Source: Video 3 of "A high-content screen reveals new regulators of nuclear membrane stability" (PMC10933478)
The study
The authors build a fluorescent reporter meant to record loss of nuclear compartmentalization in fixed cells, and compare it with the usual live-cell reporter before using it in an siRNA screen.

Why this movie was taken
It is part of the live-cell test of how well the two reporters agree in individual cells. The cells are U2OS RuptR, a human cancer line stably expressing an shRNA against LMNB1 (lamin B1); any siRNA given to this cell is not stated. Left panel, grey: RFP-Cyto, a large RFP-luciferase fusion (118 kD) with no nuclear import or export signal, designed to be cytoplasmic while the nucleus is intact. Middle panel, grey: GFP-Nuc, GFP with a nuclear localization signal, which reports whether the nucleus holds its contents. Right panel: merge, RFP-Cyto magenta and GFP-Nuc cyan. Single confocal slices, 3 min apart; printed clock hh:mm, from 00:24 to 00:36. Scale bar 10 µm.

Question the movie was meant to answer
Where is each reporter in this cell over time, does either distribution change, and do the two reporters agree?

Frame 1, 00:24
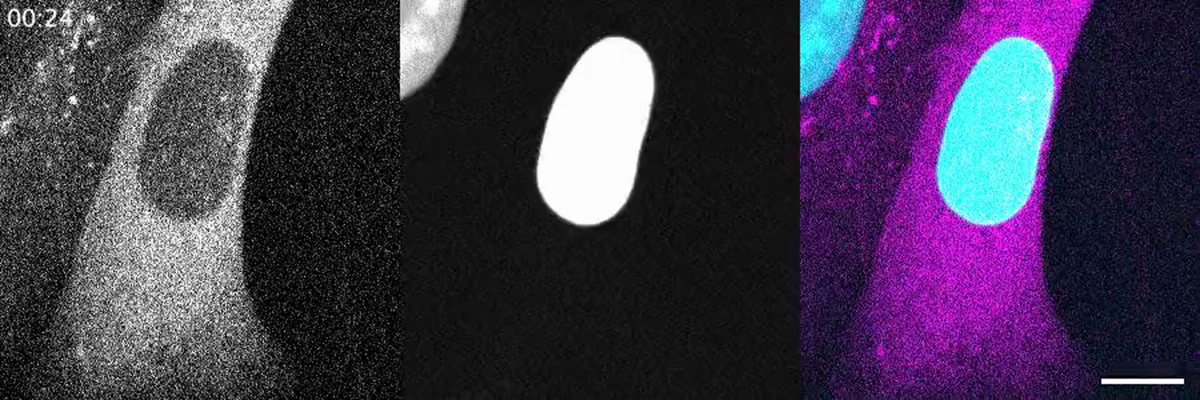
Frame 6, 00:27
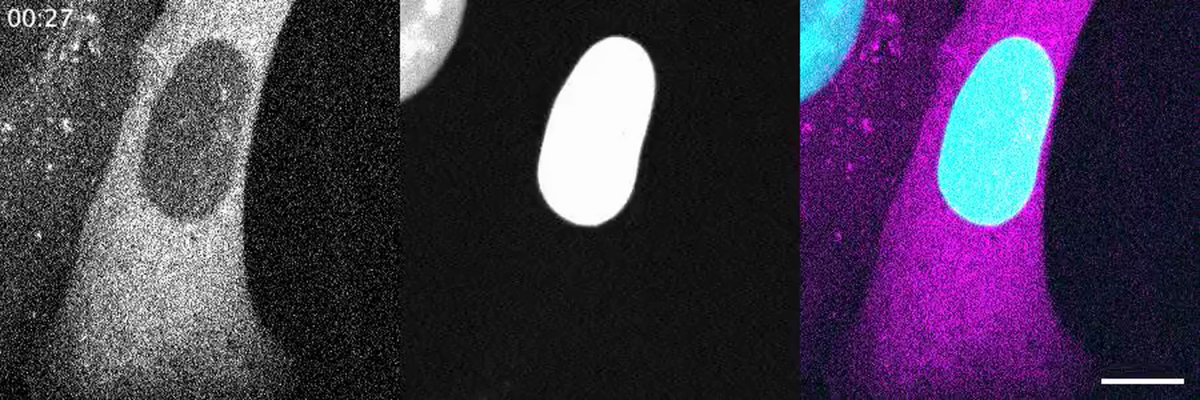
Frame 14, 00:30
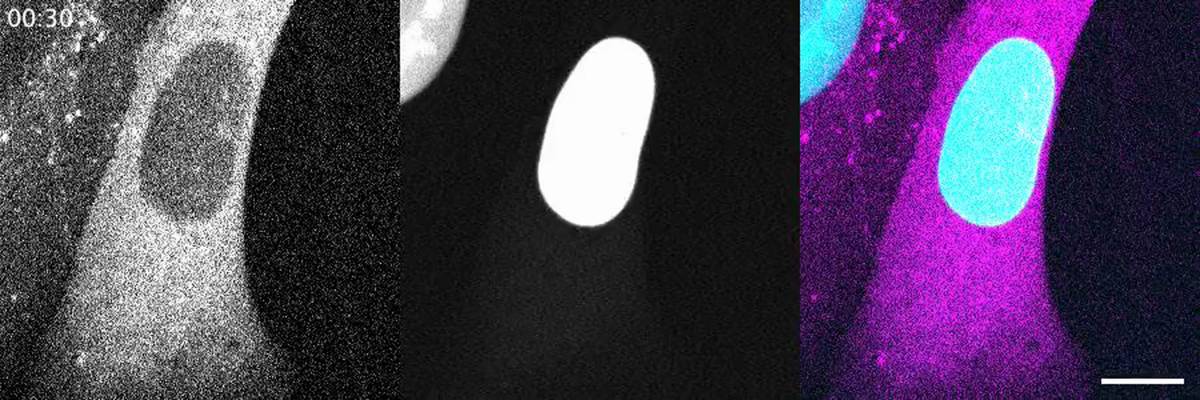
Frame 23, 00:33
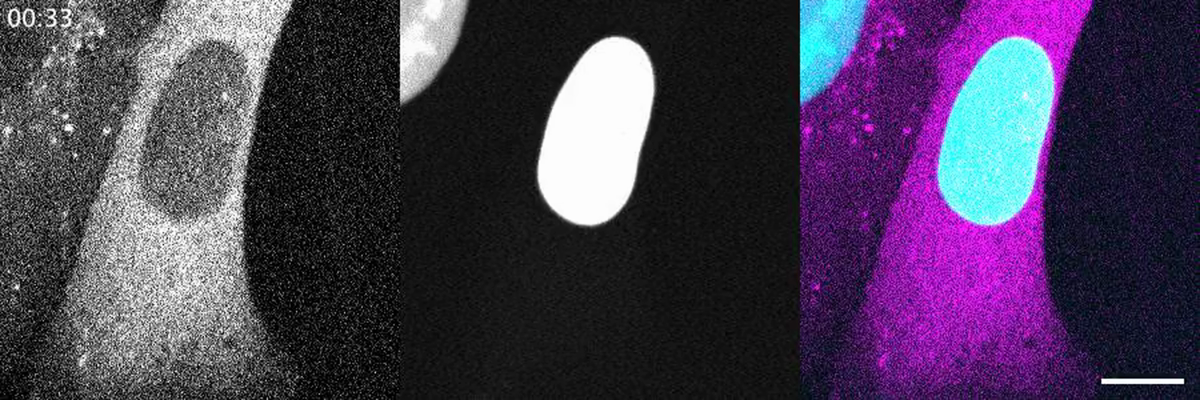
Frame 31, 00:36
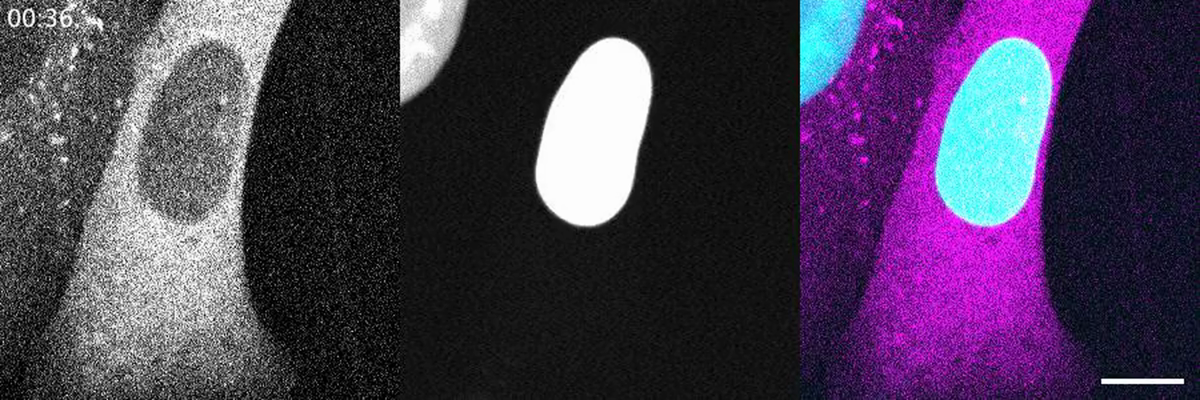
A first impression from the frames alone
Escaped GFP-Nuc stays on one side of the nucleus for minutes, when free diffusion should have mixed it. Seen: at 00:30 the GFP-Nuc haze fills the broad cytoplasm evenly but barely reaches the opposite pole (about tenfold difference relative to RFP-Cyto in the notes), and at 00:33 what remains is still mainly on the broad side. Established: a freely diffusing GFP-sized protein normally crosses a distance like this nucleus (roughly 23 µm long by the scale bar) in well under a few minutes. Inference: something must maintain the difference. The nucleus nearly fills the cell width, so thin flanking cytoplasm with a large import surface could recapture GFP before it passes, making the nucleus both a plug and a sink. Alternatives are an exit facing the broad side with continued slow leakage, or escape only seconds before the 00:30 scan. The third alone does not explain the bias at 00:33. If the sink idea is right, cytoplasmic haze would depend on cell shape and rupture site as well as leak size.

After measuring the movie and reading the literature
Escaped nuclear protein lingers on one cell side
In three of three narrow cells whose nucleus burst, the escaped protein stayed mostly on one side of the nucleus for several minutes; whether the nucleus blocks it, reabsorbs it or keeps leaking there was not tested directly.

First, what is missing. The claim that something maintains the difference needs blocked import, an inert triple GFP, seconds-scale imaging and a rupture-site marker. None can be run on these files. What follows supports the observation well and the mechanism only in part.

When this nucleus ruptures, GFP-Nuc fills the broad cytoplasm at 00:30 and barely reaches the opposite pole. RFP-Cyto is at least as bright there, so thickness and focus do not explain it. The normalised ratio is 0.10 at 00:30 and 0.17 at 00:33; 00:36 is undecided. The haze follows the cell outline.

The reader assumed a GFP-sized protein, but the reporter is a triple eGFP with an NLS (Fig. 1a). Size alone may not matter much: published monomer-to-trimer GFPs did not differ significantly, although diffusion was lower in stress fibres beneath the nucleus. The route past the 23 um nucleus is narrow. Broad-side GFP falls threefold in 3 min, inferred to be import, while nuclear RFP rises once and plateaus, against a large continuing leak. A small leak remains possible. A rough model shows narrow flanks plus import can give the 00:33 ratio in 4 of its settings, but most settings fail, and slow diffusion without uptake also fits. The left-flank signal hardly falls while the broad side does, which does not favour a strong flank sink, though glare may contribute.

Counting cells, 3 of 3 elongated ones keep a bias over at least two images: this cell, S1 and S6 siCTRL. S1 holds GFP on its narrow side for about 40 min, refuting a broad-side rule; a continuing leak probably sustains it, so it does not test persistence without leak. S6 siCTRL relaxes from 5.1 to 1.2 over 12 min, the far side first gaining as the near side falls. Of two wider cells, S5 nearly evens out by the next image, while S6 siCTDNEP1 still shows 1.36 in a second image, with contamination from a neighbour. The shape trend is therefore suggestive only: five cells, different siRNAs, no thickness reference in S6.

The source paper displays a one-sided plume (Fig. 1d) but the text and figures examined use compartment averages; Figs 2-6 were not opened. Opened rupture papers measure whole-nucleus leak or recovery. What is left as new is the measured persistence of one-sidedness in a few cells. The physics is ordinary, and any dependence on cell shape or rupture side remains to be tested.

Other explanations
(1) Slow passage alone, without the flank acting as a sink: 28%. FOR: D=2 without uptake gives 0.18-0.23 then 0.31-0.47, inside or near the measured intervals; the reporter is a triple eGFP (Fig. 1a); diffusion is lower in stress fibres below the nucleus. The flank not falling fits this better than a strong sink. AGAINST: import must act to explain the GFP loss. (2) Continued small leak from a broad-side exit: 18%. AGAINST: RFP plateau and GFP decline. FOR: likely explains the long S1 bias, where GFP stays high about 40 min; S6 siCTRL may also have leaked until about 00:30, as its nucleus was still dim. (3) Escape seconds before the 00:30 scan: may explain 00:30, not 00:33; 2%. (4) Glare, focus, thickness, display, repeats: 2%. AGAINST: RFP equal at the dim pole, haze follows the cell outline. A broad-side-specific effect is refuted: S1 holds GFP on the narrow side.

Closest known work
Nearest opened: PMC10933478 (source), whose Fig. 1d shows a one-sided plume but does not measure it. PMC5896979 (passages opened): NLS-GFP spills on rupture and is reimported; scored by nuclear ratio. PMC4962089 (opened): recovery half-time taken as repair plus re-import, leakage slowing it. PMC9617480 (opened): laser ruptures and cytoplasm/nucleus leakage ratio. PMC11263330 (opened): monomer to trimer GFP diffuse more slowly in stress fibres below the nucleus, in intact cells; it found no significant size dependence, which goes against explaining slow mixing by triple-GFP size alone. PMC3158749 (abstract only): protein diffusion modelling in cytoplasm. Nuclear-piston work is recalled only; a check did not find it. Left as new: the RFP-normalised persistence of the one-sidedness over minutes, in a few elongated cells; no passage read measures this.

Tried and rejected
Glare/background, thickness difference and repeated-frame artefacts were tested and rejected for 00:30 and 00:33. Locating the exit from nuclear RFP entry failed: the rise is similar along the axis. Nuclear GFP loss cannot be measured (saturation). S6 siCTRL was suspected to be thickness only, but its ratio relaxes toward 1. The 1D model does not separate sink from slow passage, and most of its sink settings fail. S1 ratios after about 03:18 are noisy and its value at 02:27 (about 60) is unstable, so neither is used. Literature search covered open titles and abstracts only.

